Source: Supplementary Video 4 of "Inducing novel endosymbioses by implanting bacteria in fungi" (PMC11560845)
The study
The authors inject bacteria into young hyphae (germlings) of the fungus Rhizopus microsporus with a hollow microscope probe and follow what happens to both partners.

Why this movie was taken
It concerns how the bacterium Mycetohabitans rhizoxinica moves inside its natural host, R. microsporus strain EH. Ciliobrevin D is a reversible, cell-permeable inhibitor of dynein, a motor that runs along microtubules. Top row: 40 µM ciliobrevin D. Bottom row: DMSO solvent control. Columns are labelled Before, Right After/During and Recovered. Middle column: top, just after exposure, about 1 min in drug-free medium; bottom, after 5 min in DMSO medium. Right column: 2 h (top) or 5 min (bottom) after treatment. Grey is a single bright-field image; yellow is the 2D projection of a z-stack of GFP, which labels the bacteria. The six panels play side by side, 10 s between frames; the printed clock (hh:mm:ss, relative time) runs from 00:00:00 to 00:04:50. Scale bar 20 µm.

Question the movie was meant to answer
Does ciliobrevin D affect how bacteria move within the germling, compared with the solvent control and across the three stages?

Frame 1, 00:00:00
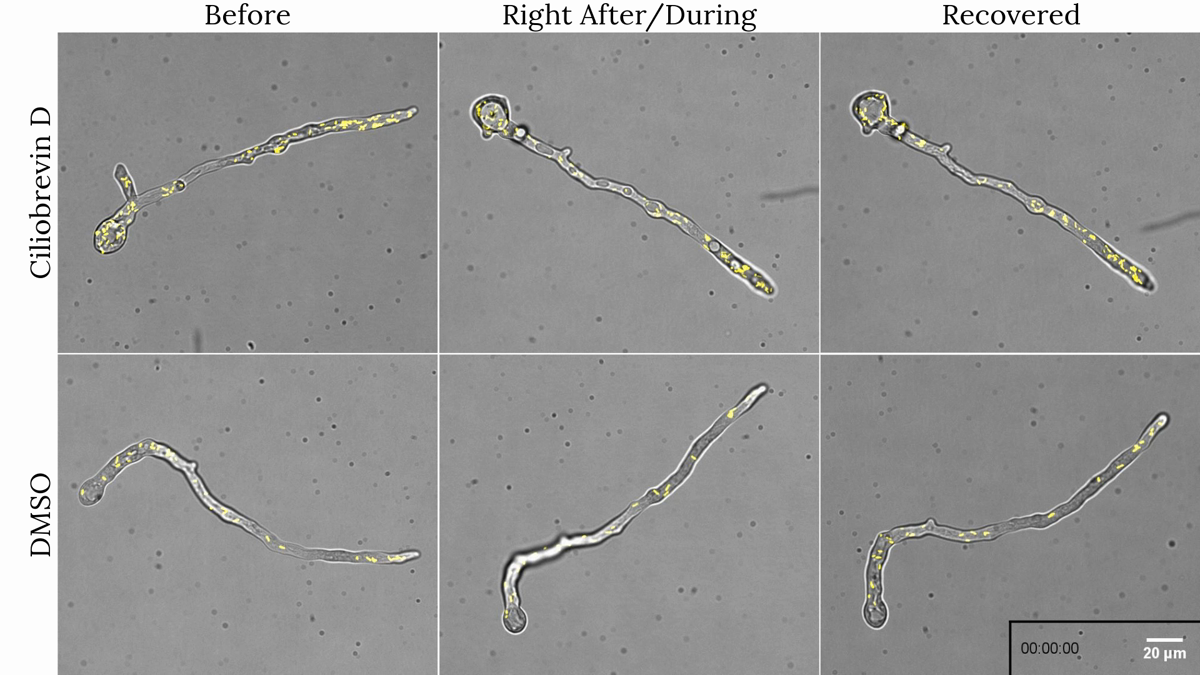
The germling is a spore of *R. microsporus* that has swollen and sent out a germ tube, and its symbiont *M. rhizoxinica* lives in the cytoplasm. Hyphae of this fungal group generally have few or no cross-walls, so bacteria could travel from spore to tip. In fungi, dynein hauls cargo along microtubules towards their minus ends, often away from the tip, while kinesins mostly work the other way and streaming cytoplasm can carry particles in bulk. The experiment asks whether blocking dynein changes bacterial movement, and whether movement returns after washout. DMSO controls for the solvent and handling.

At the start, GFP marks bacteria inside the germlings in all six panels, many resolved as separate short rods. In the ciliobrevin series they are numerous in the spore and the distal germ tube, with a sparser stretch between. The tip-side crowding is already there before treatment, so its presence just after exposure is not by itself a drug effect. The DMSO germling carries fewer bacteria, scattered along the tube, including near the tip and in the bend close to the spore. Differing bacterial loads mean each stage is best compared within its own row. One frame shows position only; displacement over the coming minutes must test dynein's role.

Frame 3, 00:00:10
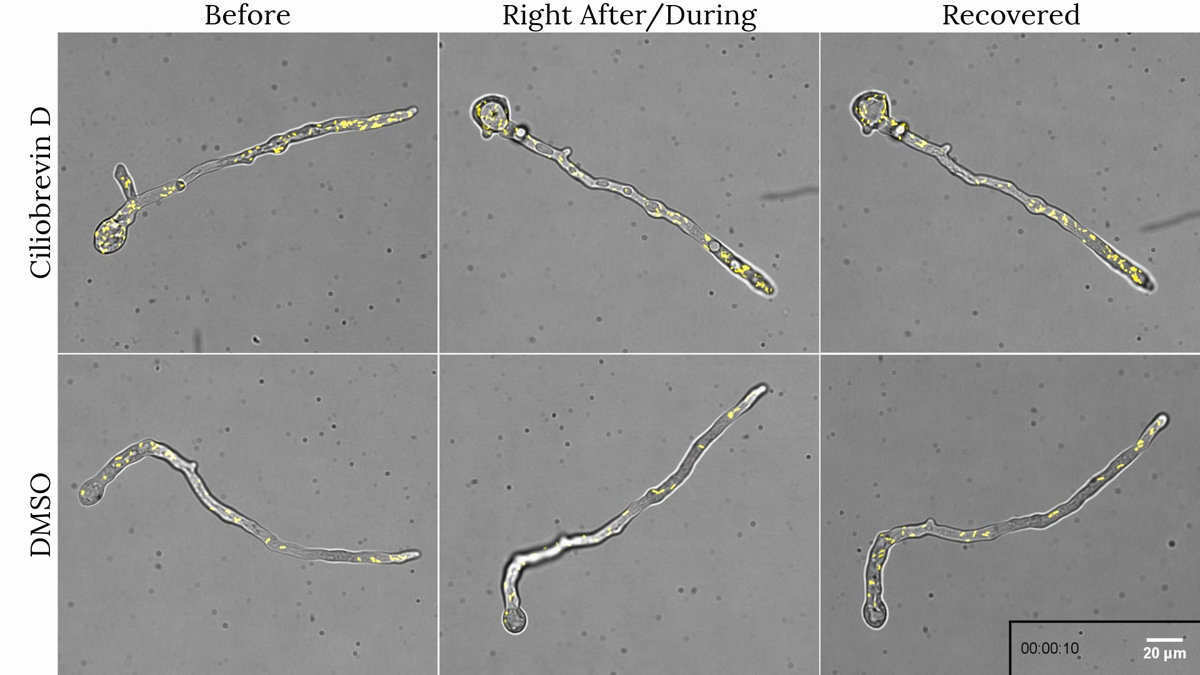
The bacteria in the untreated DMSO germling are jostling and turning in the host cytoplasm, with little travel along the tube over these 10 s. Two rods near the spore-side bend that lay at an angle to each other now sit almost parallel, and one in the middle of the tube has swung to a new tilt with almost no change of position. Rotation without net travel suggests rods loosely held in the cytoplasm, probably pushed by moving organelles or brief motor pulls. During DMSO, two rods do travel: one goes about 7 µm tipward and another about 7 µm spore-ward. Opposite steps in one tube argue against bulk streaming carrying the population along.

Just after ciliobrevin, even the jostling is nearly gone. The area occupied by bacteria overlaps by about 95% between the two time points, against about 74% before the drug and 83% after recovery. One 10 s step could still be a pause, but a whole population pausing at once would be unusual.

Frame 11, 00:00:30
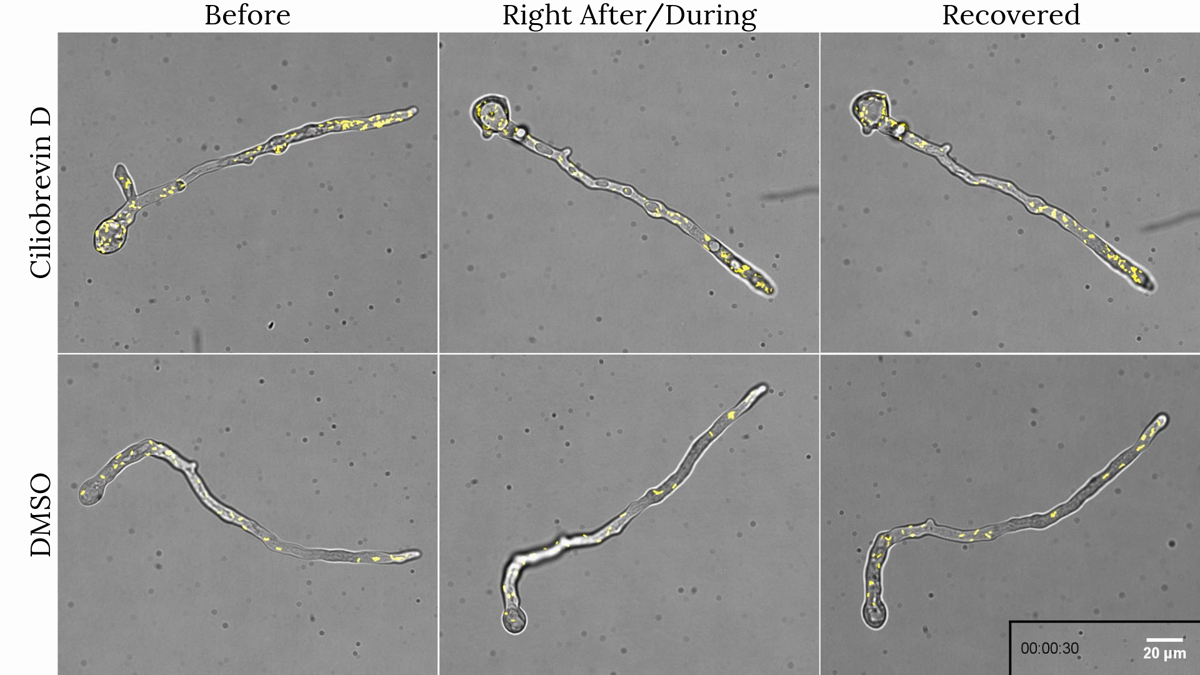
A bacterium in the germling bathed in DMSO is making a sustained tipward journey. It lies alone in a long empty stretch of tube, so its identity is fairly safe, and it covers about 9 µm in these 20 s, turning as it goes, while its nearest neighbours barely move. Independent travel of this kind fits motor-driven transport better than bulk flow; if microtubule plus ends face the tip, a kinesin is the natural candidate. Elsewhere in the DMSO series rods mostly make small moves, and a few near the tip of the recovered germling string out in a looser file.

The bacteria just after ciliobrevin remain almost motionless, in the spore as well as the tube: their overlap over 20 s stays near 94%, against 65% before the drug. The loss of local jostling is hard to explain as normal pausing. In the recovered germling the overlap falls to about 77%, so some movement is back. Its spore bacteria lie in a rim around a clear centre, probably a large vacuole confining them to peripheral cytoplasm.

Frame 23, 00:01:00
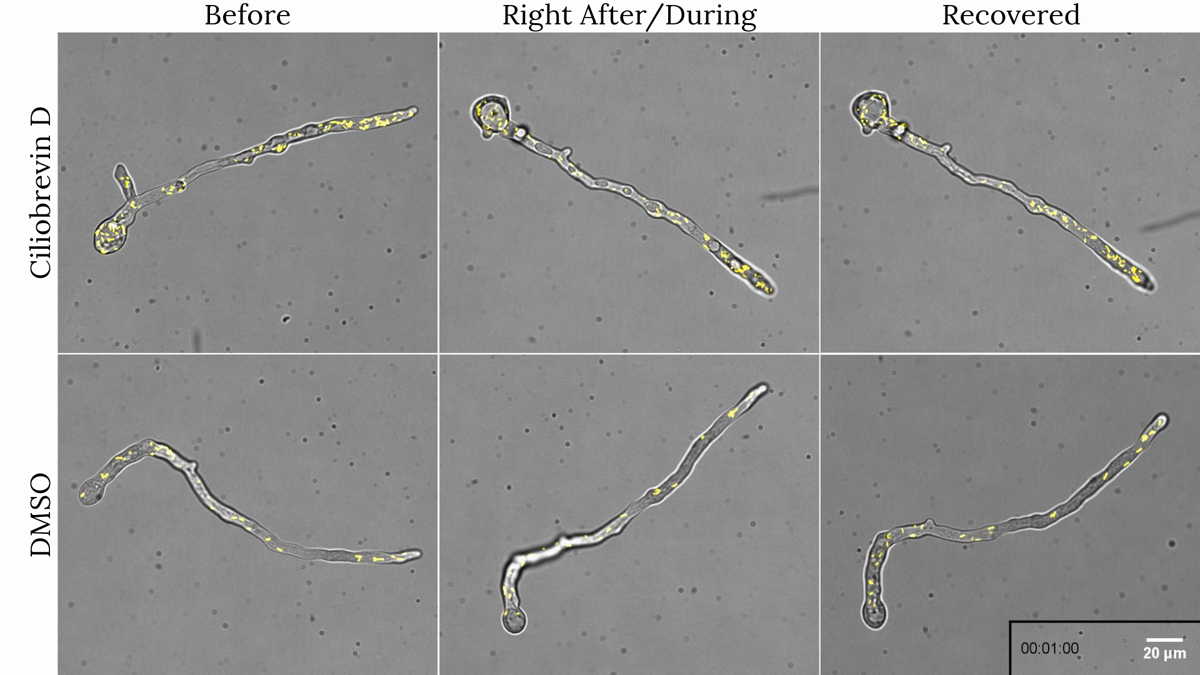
The bacteria in the untreated DMSO germling are now regrouping over several micrometres, each by its own path. At the spore neck, a rod from farther up the tube has closed on its neighbour by 00:00:40, and the pair persists at 00:01:00. Near the tip, the middle cluster fills out at 00:00:50, then the lone rod on its spore side gains a partner. During DMSO, the rod that travelled tipward pauses, reverses and comes back about 4 µm spore-ward, which suggests one bacterium can switch between opposing motors, perhaps kinesin and dynein.

In the untreated ciliobrevin-series germling, several bacteria draw together beside a small round body. A short side bud stands at the same distance from the spore in the treated panels, so this body is probably that bud seen end-on.

Just after the drug, bacteria along the whole germling keep their stations. After recovery, a mid-tube rod creeps about 5 µm spore-ward, so directed movement is possible again, though slow.

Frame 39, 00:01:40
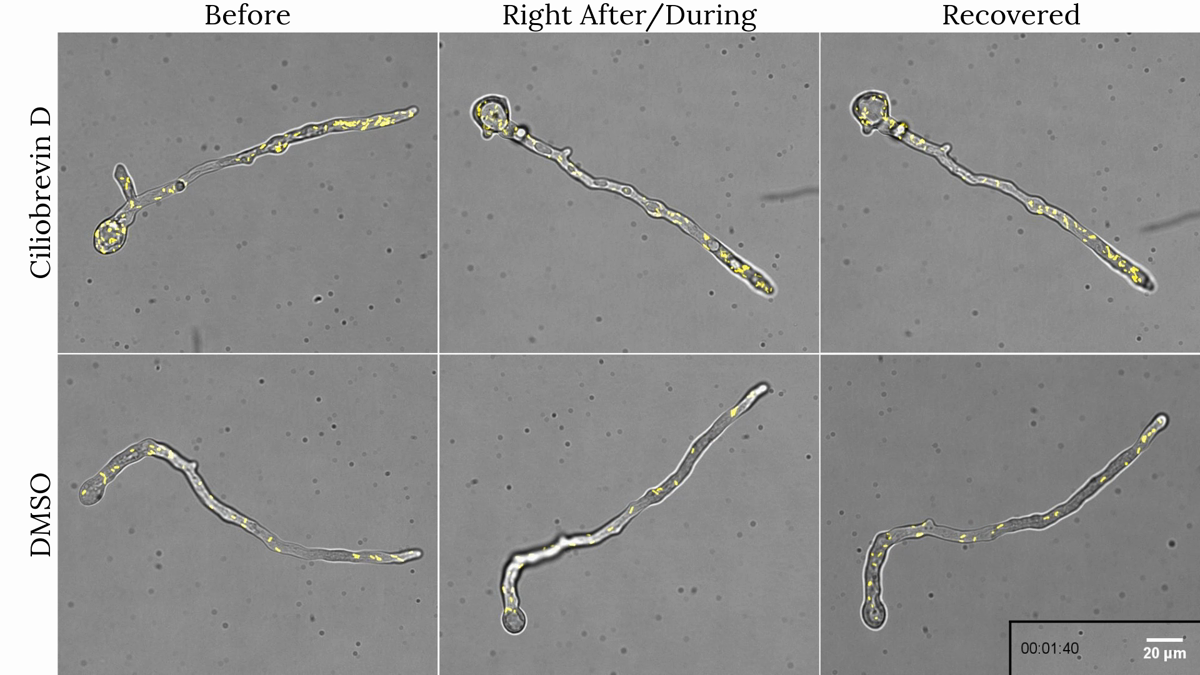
Bacteria in untreated hosts are now travelling toward the spore as well as jostling. In the DMSO germling, rods strung along the tube above the spore neck draw closer to it in successive steps of up to about 9 µm, and several crowd there by 00:01:40. Near the tip, another group gathers at 00:01:20 to 00:01:30, then spreads back into a file. Neighbours mid-tube barely shift, so local transport explains this better than streaming of the whole cytoplasm. During DMSO, the lone rod keeps returning, about 10 µm spore-ward by 00:01:30 at roughly 0.3 µm/s. If microtubule minus ends lie spore-ward, dynein could supply these moves.

In the untreated ciliobrevin-series germling, the bunch beside the end-on bud loosens into a line on its spore side.

Just after the drug, bacteria still hold their stations, with about 92% overlap across 40 s against 59% before, so suppression now looks real. After recovery the overlap is about 71%: rods in the spore, near the neck and around the mid-tube bulge change places, while the crowd nearer the tip shifts less.

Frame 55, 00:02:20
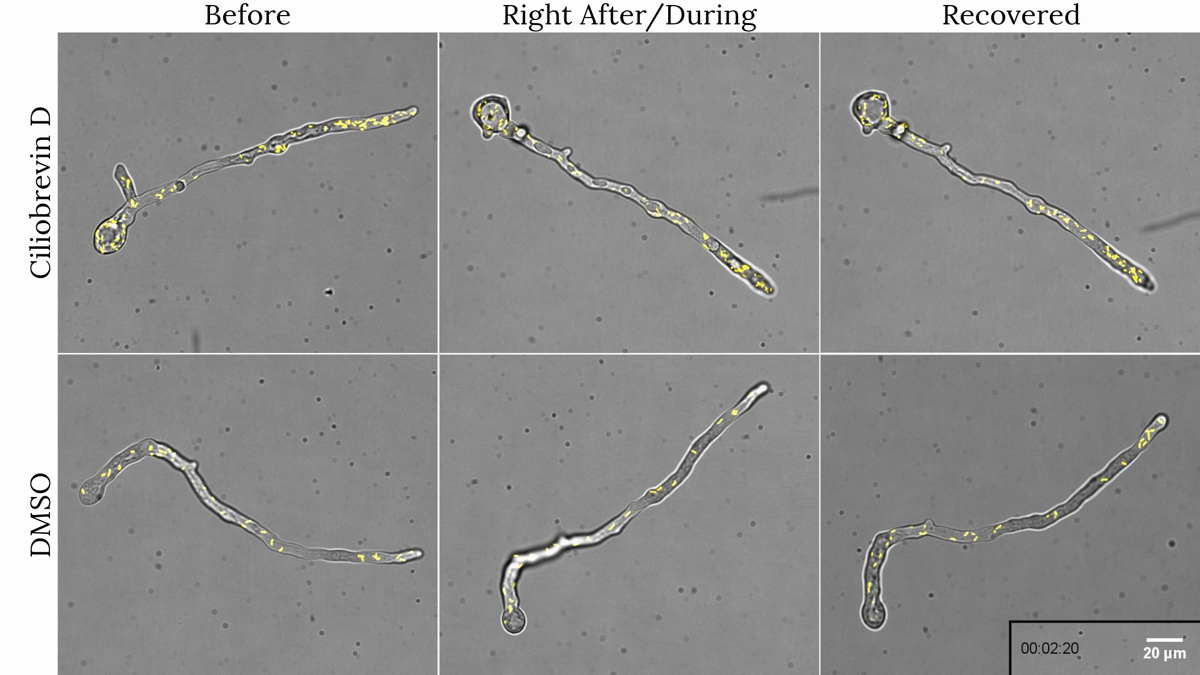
Bacteria in all DMSO stages now move both ways along the tube, and one makes a fast run. In recovered DMSO, a rod leaves a group beside the small side bud after 00:02:00 and covers about 8 to 9 µm tipward in each of two 10 s steps. This pace, close to 1 µm/s, is plausible for a microtubule motor, while rods ahead of and behind it stay put. In the untreated germling, the rods at the spore neck loosen into a spaced file. Nearer the tip, a rod appears about 8 µm spore-ward of its group at 00:01:50, and the gap closes by 00:02:00. If it is the same bacterium, dynein alone would not explain both directions. With DMSO present, a tip-side cluster stays compact until 00:02:10, then one rod leaves it spore-ward, so solvent does not abolish movement.

In the untreated ciliobrevin-series germling, one bacterium leaves the tip side of the end-on bud and moves several micrometres tipward.

Just after ciliobrevin, no bacterium changes station. After recovery, bacteria in the spore and mid-tube shift visibly, which supports returning mobility; the dense tip-side crowd changes little.

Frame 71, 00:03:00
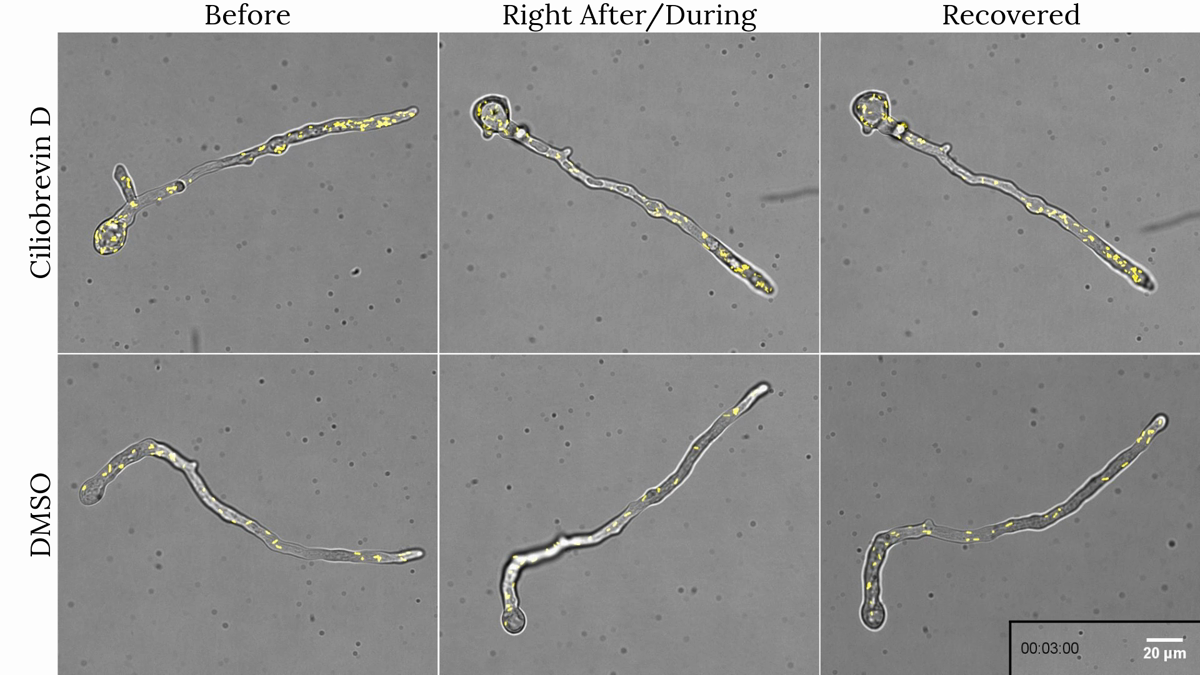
The germling just after ciliobrevin, motionless until now, suddenly slips inside its wall. Between 00:02:30 and 00:02:40 the clear oval bodies, probably vacuoles, and the bacteria between them shift together about 1 to 2 µm spore-ward in the spore-side half of the tube, while the tip crowd stays put. The wall and surroundings do not move, so this is a passive displacement of cytoplasm, perhaps from a pressure change or local vacuole rearrangement, rather than bacteria stepping singly. Afterwards they are still again.

In the untreated ciliobrevin-series germling, rods in the loose line draw together beside the end-on bud by 00:03:00, a few micrometres tipward, while a lone bacterium beyond it wanders back and forth. Opposite moves near one site fit short independent runs better than one-way flow.

During DMSO, a rod moves about 5 µm to rejoin the tip-side cluster, and in recovered DMSO the tipward runner reaches the next group by 00:02:30. After recovery from ciliobrevin, a rod leaves the mid-tube bulge spore-ward by 00:03:00, a first sign of longer travel.

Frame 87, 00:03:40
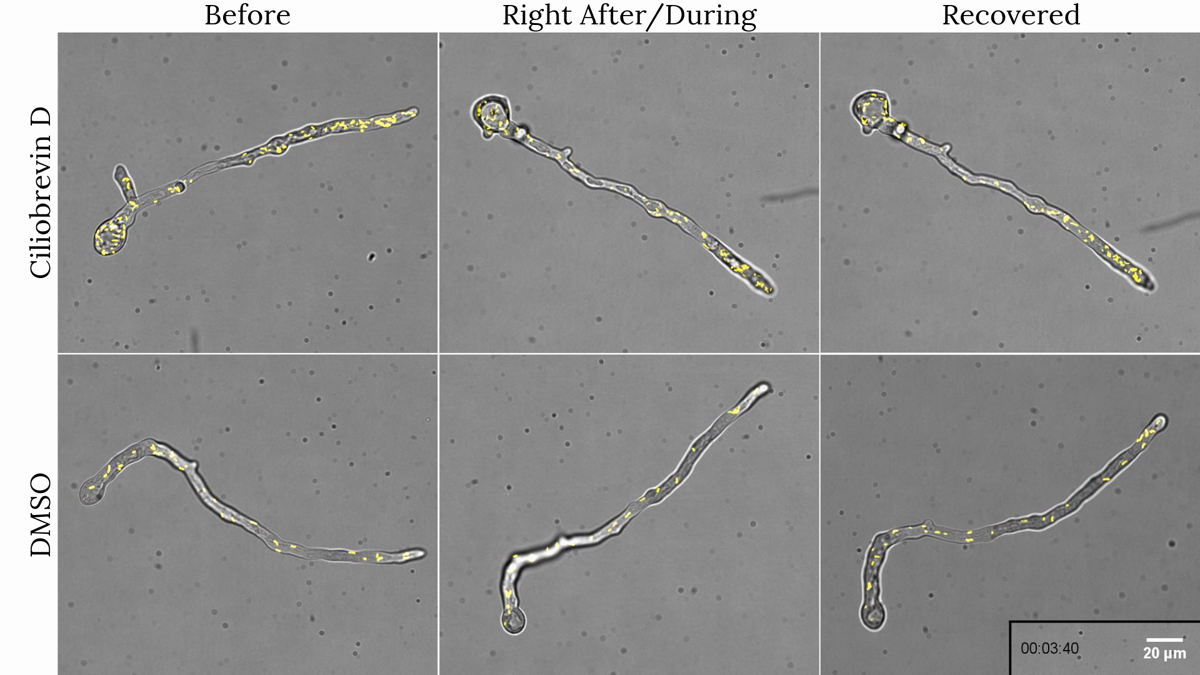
A bacterium in the recovered ciliobrevin germling makes the first clear directed run of that stage. It has left the mid-tube bulge and travels about 13 µm spore-ward through an otherwise empty stretch by 00:03:40, at roughly 0.3 µm/s, before slowing near a stationary neighbour. The rods it approaches hold their places, so bulk flow is unlikely. If minus ends lie spore-ward, as in other filamentous fungi with plus ends at the tip [PMC9802684], this is the direction dynein would drive, so the run supports returning dynein-based transport.

In the untreated DMSO germling, the lone rod in the spore, parked for most of the movie, creeps several micrometres toward the tube, and farther along a rod separates about 7 µm tipward from its companions. In recovered DMSO, several rods move tipward by different amounts.

In the untreated ciliobrevin-series germling, the bunch stays beside the end-on bud, and the lone bacterium beyond it only wavers by a few micrometres. Just after ciliobrevin, bacteria hold their stations again.

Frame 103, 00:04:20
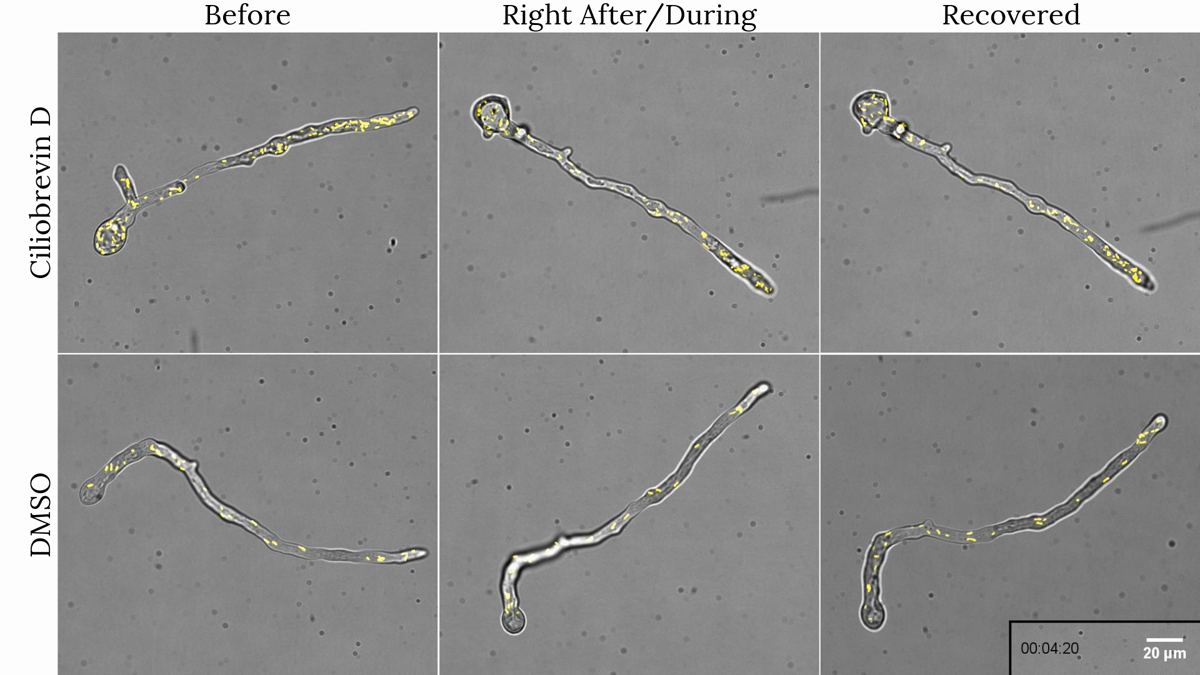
Bacteria in both untreated germlings make long spore-ward runs. In the DMSO germling, one leaves the neighbourhood of the tip-side group just after 00:03:40, covers roughly 12 µm in 10 s and 8 µm in the next, then slows as it meets a nearly stationary rod; after 00:04:10 the two can't be separated. In the ciliobrevin-series germling before drug, a bacterium leaves a group on the spore side of the mid-tube bulge at about 00:04:00 and covers some 15 µm in 20 s. Rods left behind mostly hold their stations, so bulk streaming is a poor explanation. Runs near 1 µm/s are plausible for microtubule motors. If minus ends lie spore-ward, dynein is the natural candidate, though a narrow local current is not excluded. Rods above the spore neck of the DMSO germling draw into a tighter group, while the one in the spore stays short of joining them.

Just after ciliobrevin, no bacterium makes a comparable run, which strengthens the case for suppressed transport. After recovery, bacteria keep shifting in the spore and mid-tube, without another long run in this interval.

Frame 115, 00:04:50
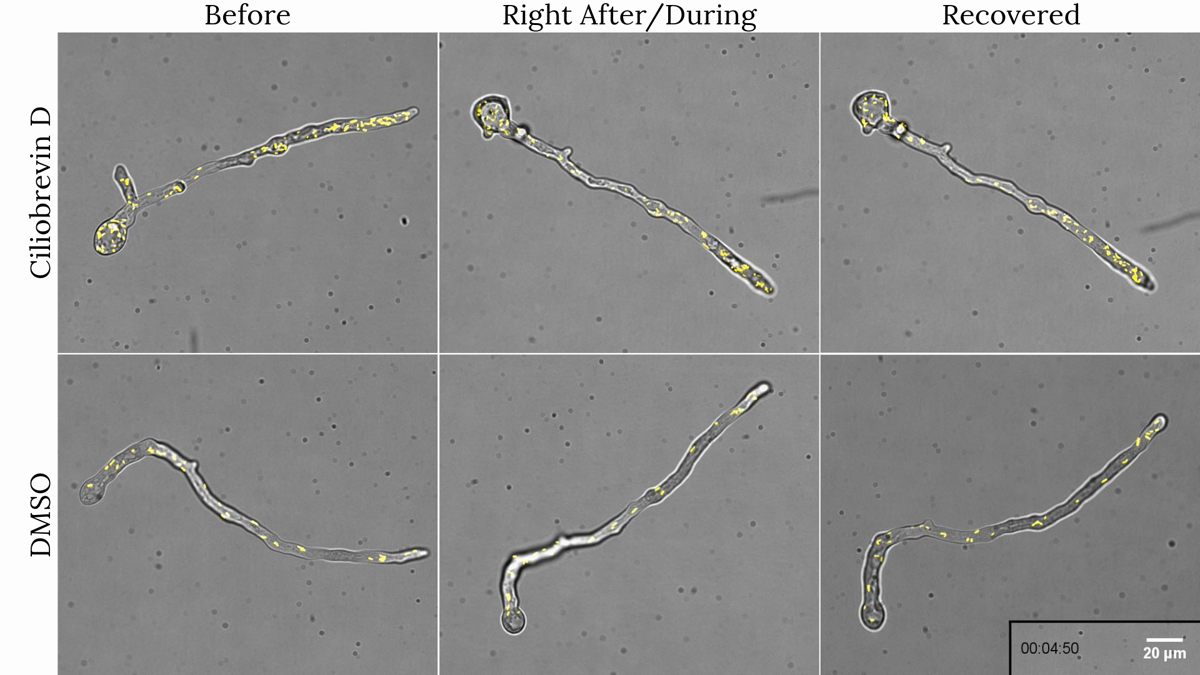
Bacteria run in both directions in the drug-free hosts to the end. In the germling bathed in DMSO, one rod travels about 20 µm tipward between 00:04:30 and 00:04:50, and another farther along goes about 17 µm tipward in 30 s; kinesin would be the likely motor if plus ends face the tip. In the untreated ciliobrevin-series germling, the spore-ward runner probably jumps another 17 µm by 00:04:30, then wavers near a second rod. In the untreated DMSO germling, the long-distance traveller has stopped: it stays against the rod it met. A different pair nearer the spore spreads apart by a few micrometres.

Just after ciliobrevin, bacteria remain at their stations. After recovery, the population moves again, but less than before treatment. The three ciliobrevin stages are probably one germling rolled about its long axis, because its length and the spacing of its side branch, small bud and bulge match. The within-row comparison therefore holds, and 2 h of washout brought little tip growth; why is unclear.

